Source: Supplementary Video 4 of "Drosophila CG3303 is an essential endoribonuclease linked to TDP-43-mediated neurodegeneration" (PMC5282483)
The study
The authors study CG3303 (named dendoU), a fly gene related to a family of RNA-cutting enzymes. They lower its expression by RNA interference (RNAi) in all neurons or in neuron subtypes, and examine development, lifespan and movement in the flies.

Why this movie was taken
It belongs to the walking tests of adult flies. Here dendoU is targeted in post-mitotic neurons with the pan-neuronal driver elav-GAL4 and a second, independent RNAi line (P{KK115483}VIE-260B; genotype elav-G4/+; UAS-dendoU RNAi/+). Separate movies show control flies (elav-G4/+) and the first RNAi line. It is a single ordinary-light colour view through a stereomicroscope, with no fluorescent marker, of a fly in a round, glass-covered plastic chamber. The methods say that flies for walking tests were aged 3–4 days and moved without anaesthesia. The recording lasts about 30 s; no clock or scale bar is visible in the frames supplied.

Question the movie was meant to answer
How does a fly carrying this second neuronal dendoU RNAi line stand, move and walk when left free on a flat surface?

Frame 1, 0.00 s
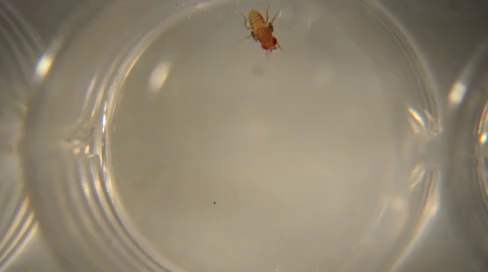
The system is an adult fly's walking machinery. Normally, descending neurons from the brain start, stop and steer walking, while circuits in the ventral nerve cord time each leg's swing and stance. Motor neurons drive the leg muscles through glutamatergic synapses, and leg proprioceptors report load and joint position. Together they usually hold the body off the ground and produce an alternating tripod gait. Here elav-GAL4 drives RNAi against dendoU, a predicted RNA-cutting enzyme, in post-mitotic neurons, so any motor defect should begin in neurons, although muscles and legs could suffer secondarily. Using a second RNAi line tests whether a phenotype depends on the target rather than on one construct's off-target effects.

The fly is near the chamber rim with its head toward the open floor and several legs splayed outward from the body. One frame cannot separate a stance from a step or a failure of support. The banded abdomen lies exposed, with no flat wing blades over it, and short dark pads flank the thorax. These may be unexpanded wings, which in other work can follow a failure of the neuropeptide signalling (bursicon) that triggers expansion after eclosion. Folding, damage or poor resolution could also explain them. Whether the fly can walk remains open.

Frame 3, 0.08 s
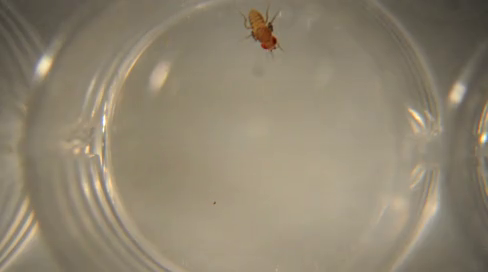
The fly is standing rather than walking over this interval: its body keeps the same place and heading, and the middle and hind legs hold the same splayed positions. In other work, a briskly walking fly completes roughly one step cycle in 80 ms and travels a good fraction of its body length, so sustained fast walking is unlikely here. A slow step or postural adjustment could still be under way. The tip of a foreleg may have shifted ahead of the head, but the change is too close to the resolution limit to call a step.

Holding still does not reveal a defect. Healthy flies pause often, with tonic motor-neuron firing and leg proprioceptive feedback maintaining the stance, whereas a fly with impaired walking circuits could look the same for so short a time. Whether this fly can start and coordinate steps remains open.

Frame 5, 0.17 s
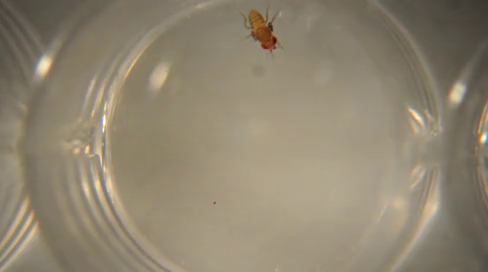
The fly is still holding its stance: its body place, heading and splayed legs match those of the previous frame, and no leg visibly lifts or swings. The foreleg tip suspected of shifting earlier has not gone on to a visible step, so that change now looks more like a small adjustment, or none at all, than the start of walking.

About 170 ms of standing would span roughly two step cycles of a briskly walking fly in other work, so the leg circuits are probably not running a fast walking rhythm now. The unchanged posture fits tonic motor output with few or no walking commands from the brain. It could equally come from weakened drive to the legs, because dendoU RNAi acts in neurons at every level of this pathway. A healthy fly can pause far longer than this, so the stillness cannot yet separate a choice not to walk from an inability to do so.

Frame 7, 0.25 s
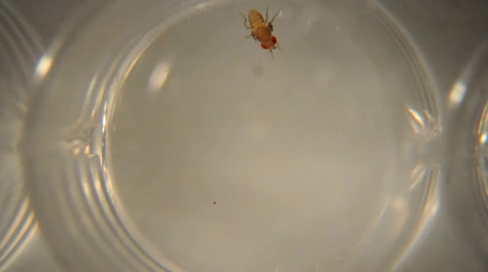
The fly still holds its stance: its body place, heading and splayed middle and hind legs match the previous frame, and no leg visibly swings. The quarter second seen so far would span about three step cycles of a briskly walking fly in other work, so the leg circuits are very unlikely to be producing a fast walking rhythm.

The posture also shows no visible sway, lurch or leg slip. Neurons carrying the dendoU RNAi are therefore probably still supplying enough steady motor output, adjusted by leg proprioceptors, to keep the fly in place. That is weak evidence of health, because a view from above cannot show whether the legs hold the body clear of the floor or whether it rests on its underside. Standing also demands much less coordination than stepping, and a defect in starting or timing steps would stay hidden until the fly tries to walk.

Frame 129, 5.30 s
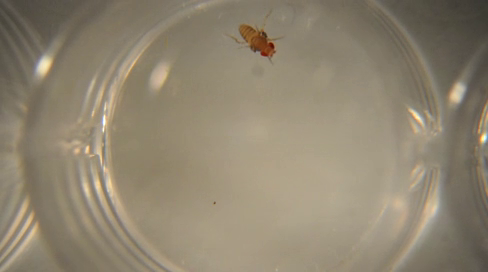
The fly moves its legs again and again yet hardly travels, so leg motor output is present but poorly converted into walking. Small leg adjustments begin before 1 s, first nudging the body slightly backward and then, near 2 s, slightly headward. Most of the roughly 25 degree turn toward its left comes in one pivot at about 3.6-4.1 s, in which the abdomen swings farther than the head. The net shift over 5 s is only about a quarter of a body length.

A left leg, most likely the middle one, repeatedly folds in beside the wing pad and reaches far out again, at least four times between about 1.8 and 5.3 s and at irregular intervals. The last of these strokes takes about a quarter second while the body and most other legs stay put. Motor neurons, synapses and muscles of that leg therefore work well enough for quick movement, which argues against complete paralysis. Repeated strokes by one leg without matching strokes from its partners suggest poor interleg coordination or poor ground contact. Searching for a foothold could look similar, and so could pushing at the unexpanded-looking wing next to it.

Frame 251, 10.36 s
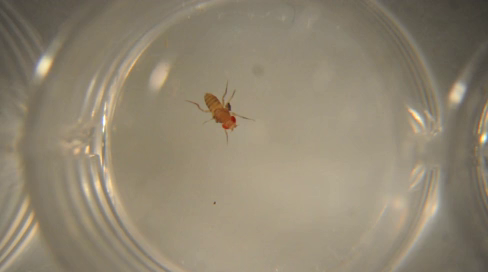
The fly now relocates, but in abrupt sideways lurches rather than steady walking. It has left the rim and moved about 1.8 body lengths, almost all toward its own right (about 1.7 body lengths, against 0.6 headward), with its heading nearly unchanged. The sideways motion is present from moment to moment, so this is true sidling and not a curved walk. The largest lurches, near 7.6, 8.1 and 9.7 s, each carry the body roughly a third of its length within about a quarter second, with slow creeping or pauses between them. A small hop cannot be excluded for the fastest.

Just before and during the first lurch the fly throws its dark pads out from the thorax: the left one by about 7.5 s and then the right. Both are back at the body by about 7.7 s. Paired, hinged movement identifies them as short, unexpanded wings. Wing muscles may be raising them as in an escape or flight attempt, or the middle legs may be pushing them outward.

At the end, the right hind leg swings from beside the abdomen to full reach and the right foreleg then reaches outward while the body advances little. Motor neurons can drive separate legs, but their strokes come in bursts that are poorly matched across the body.

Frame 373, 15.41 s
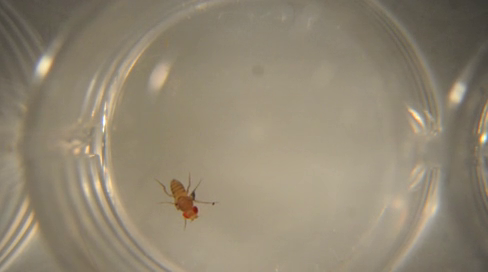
The fly makes its longest run here, so it can sustain stepping for more than a second. It covers about 2.1 body lengths in 5 s, again mainly toward its right (about 1.9) with about 1.1 headward, while turning roughly 10 degrees to the right. Half of this comes in one bout at about 12.4-13.9 s that averages about 0.75 and peaks near 1.2 body lengths per second. That is a few millimetres per second for a fly of ordinary size, below the 7-45 mm/s averages of freely walking wild-type flies (PMC3545443).

Legs on both sides change position during the bout. The left middle and hind legs often trail together at long reach while the body moves away from them, which suggests that they push it rightward. Neighbouring legs of one side stretched out together do not look like the usual alternation, although the frames are too far apart to time the steps or exclude a tripod.

From about 15.0 s the left foreleg rests on or beside a dark particle on the floor, and its reach stays nearly fixed as the body drifts on diagonally to the right. The leg is then probably bearing stance. The left middle and hind legs swing while this drift continues. The dark wing pads still look unexpanded.

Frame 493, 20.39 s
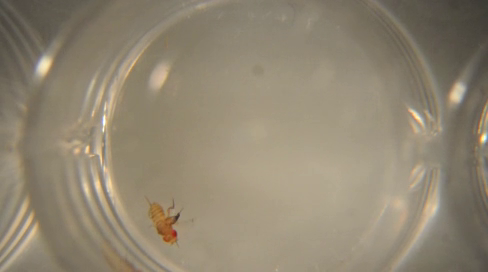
The fly slows to a sideways creep and ends about 0.7 body length nearer the rim, almost all of it toward its right with heading nearly unchanged. The last 0.2 s alone carries it about a seventh of a body length in that direction, several times the 5 s average, so stepping drive still comes in bursts.

Throughout this creep the left foreleg drags the dark floor particle with it for about half a body length, so debris is stuck to, or trapped under, its foot. Such a load could itself disturb stepping and foot feedback, alongside any neural coordination defect.

From about 20.0 s the left wing pad lifts away from the thorax on a pale base, is held straight out, swings back and then forward as the body slides. The left hind leg, seen separately behind it, bends sharply. The tip of another leg, probably the middle one, appears at the end of the pad, so that leg may be caught against the wing or be pushing it; wing muscles could also raise it. Here too, as in the lurch near 7.5 s, wing movement accompanies a quicker sideways shift, although which drives the other is unclear. The left legs may be pushing the body rightward, but no tripod is evident.

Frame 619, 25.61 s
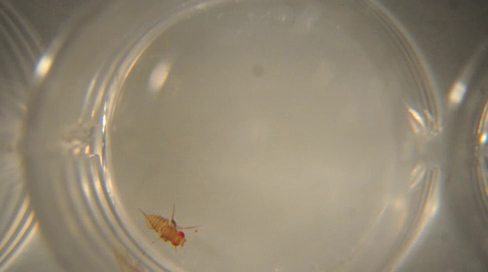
The fly pivots beside the rim and then stops. Over 5 s it has turned roughly 25 degrees toward its left, nearly all of it at about 21.5-22.4 s, while its body centre has shifted only about a fifth of a body length. The steps behind this turn are visible: from about 20.6 s right legs reach out onto the rim wall, and during the pivot a right leg stays extended toward the wall while left legs swing one after another. Unequal strokes on the two sides are what a turn needs, so descending commands and leg circuits can still produce asymmetric drive. The rim may stop the rightward drift and give the right legs a surface to push against.

The left wing pad is raised once more at about 20.5-20.6 s and is folded back against the thorax by 20.8 s, so any entanglement with a leg was brief. The left foreleg leaves the dark particle behind at about 20.7 s, and the particle then stays in place on the floor, so it was debris and not part of a foot.

After small leg adjustments that end near 23.5 s, the body and visible legs hold still, with one left leg held straight out past the pad and the left foreleg reaching headward. This fits tonic motor output between bouts; a normal pause remains possible.

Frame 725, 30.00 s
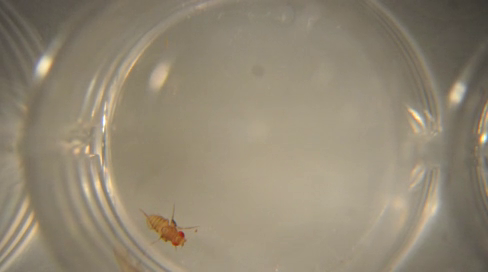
The fly keeps exactly the stance it had 4.4 s earlier: one left leg still reaches out past the dark pad, the left foreleg still points headward, and neither the body nor any visible leg moves in between. The pause is therefore continuous, with no visible tremor, slip or progressive collapse. Tonic motor output with few or no walking commands would produce this.

Over the whole recording, the fly moves single legs, relocates and turns, but in bouts and lurches separated by stillness, mostly sideways to its right. In the matching control movie most flies walk or run for much of the time, at roughly ten times this fly's typical speed, and have full wing blades. In the movie of the first RNAi line, flies largely stay in place, and those seen clearly have dark, unexpanded wing pads like this fly's. Impaired walking and unexpanded wings thus recur with two RNAi constructs and are absent from the driver control, which is consistent with neuronal dendoU loss impairing walking initiation or interleg coordination, and possibly post-eclosion neuropeptide signalling. None of the movies reports dendoU level or neuronal activity, so the cause remains an inference.

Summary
In flies, brain descending commands start and steer walking, ventral nerve cord circuits time leg swing and stance, and motor neurons and leg proprioceptors carry this out. Here dendoU RNAi acts in post-mitotic neurons. The fly stood nearly still for about 0.8 s, then shuffled slightly backward and headward, with one left leg, probably the middle one, stroking repeatedly. It pivoted left at 3.6–4.1 s and crept diagonally to its right until about 7 s. Sideways lurches followed near 7.6, 8.1 and 9.7 s, the first with both short wings thrown outward. By 10.36 s it had moved about 1.8 body lengths, and by 15.41 s about 2.1 more, half of that in one bout at 12.4–13.9 s. It then crept sideways, with a floor particle caught at the left forefoot until about 20.7 s, and pivoted left at 21.5–22.4 s with right legs reaching to the rim wall. From about 23.5 s until 30.00 s it did not visibly move. Probably leg drive survives, while coordination or initiation is weak.

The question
This fly stands with its legs splayed, keeps a steady posture without visible tremor, moves single legs, turns and relocates. It is not paralysed. Its walking is intermittent and mainly sideways to its right: it stays below about 0.2 body length per second for some 70% of the time, with brief lurches. In the control movie most flies walk or run for much of the time, typically around two body lengths per second by a rough estimate, whereas first-RNAi-line flies barely travel. This second line therefore also shows impaired walking, and this fly does cover ground. The movie cannot show whether the body is held off the floor, cannot time steps finely enough to exclude a tripod, and shows one fly only. It reports neither dendoU level nor neuronal activity, so the cause is inferred from the genotypes.

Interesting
First, the wings are unexpanded. Clearly seen flies of the first RNAi line have the same dark pads, while control flies have full blades. Neuronal RNAi may disrupt bursicon-producing (CCAP) neurons; changing one transcription factor in CCAP neurons leaves wings folded (PMC6936260). There is a specific caution: some KK lines carry an insertion at 40D that misexpresses tiptop, and an elav-GAL4 driver with such an insertion gives non-inflating wings (PMC4735554). Whether this line carries it is unknown. The first line is not from the KK collection, so that artefact should not explain its wings. I am sure of the wing state and unsure of the cause. PCR for the insertion, a 40D-only control, RNAi limited to bursicon neurons, and rescue with RNAi-resistant dendoU would separate these.

Second, the drift favoured the fly's right until about 20 s with little change of heading. This could mean unequal leg drive, a damaged leg, debris on the left forefoot (only after 15 s), or left legs catching on the mobile wing pad. Confidence is low from one fly. Tracking many flies, with high-speed footfall imaging and wing stubs removed, would test it.

Third, the lurches near 7.6 s and the slide near 20.4 s came with wing pads thrown outward. This may be a flight or escape attempt, or legs pushing the wings; I am sure of the coincidence in time only. In other work, flies with silenced leg sensory neurons step imprecisely but keep a tripod (PMC3545443), so lost feedback alone would not readily explain disordered stepping. Optogenetically activating walking-command neurons in RNAi flies would show whether sustained coordinated stepping is available.

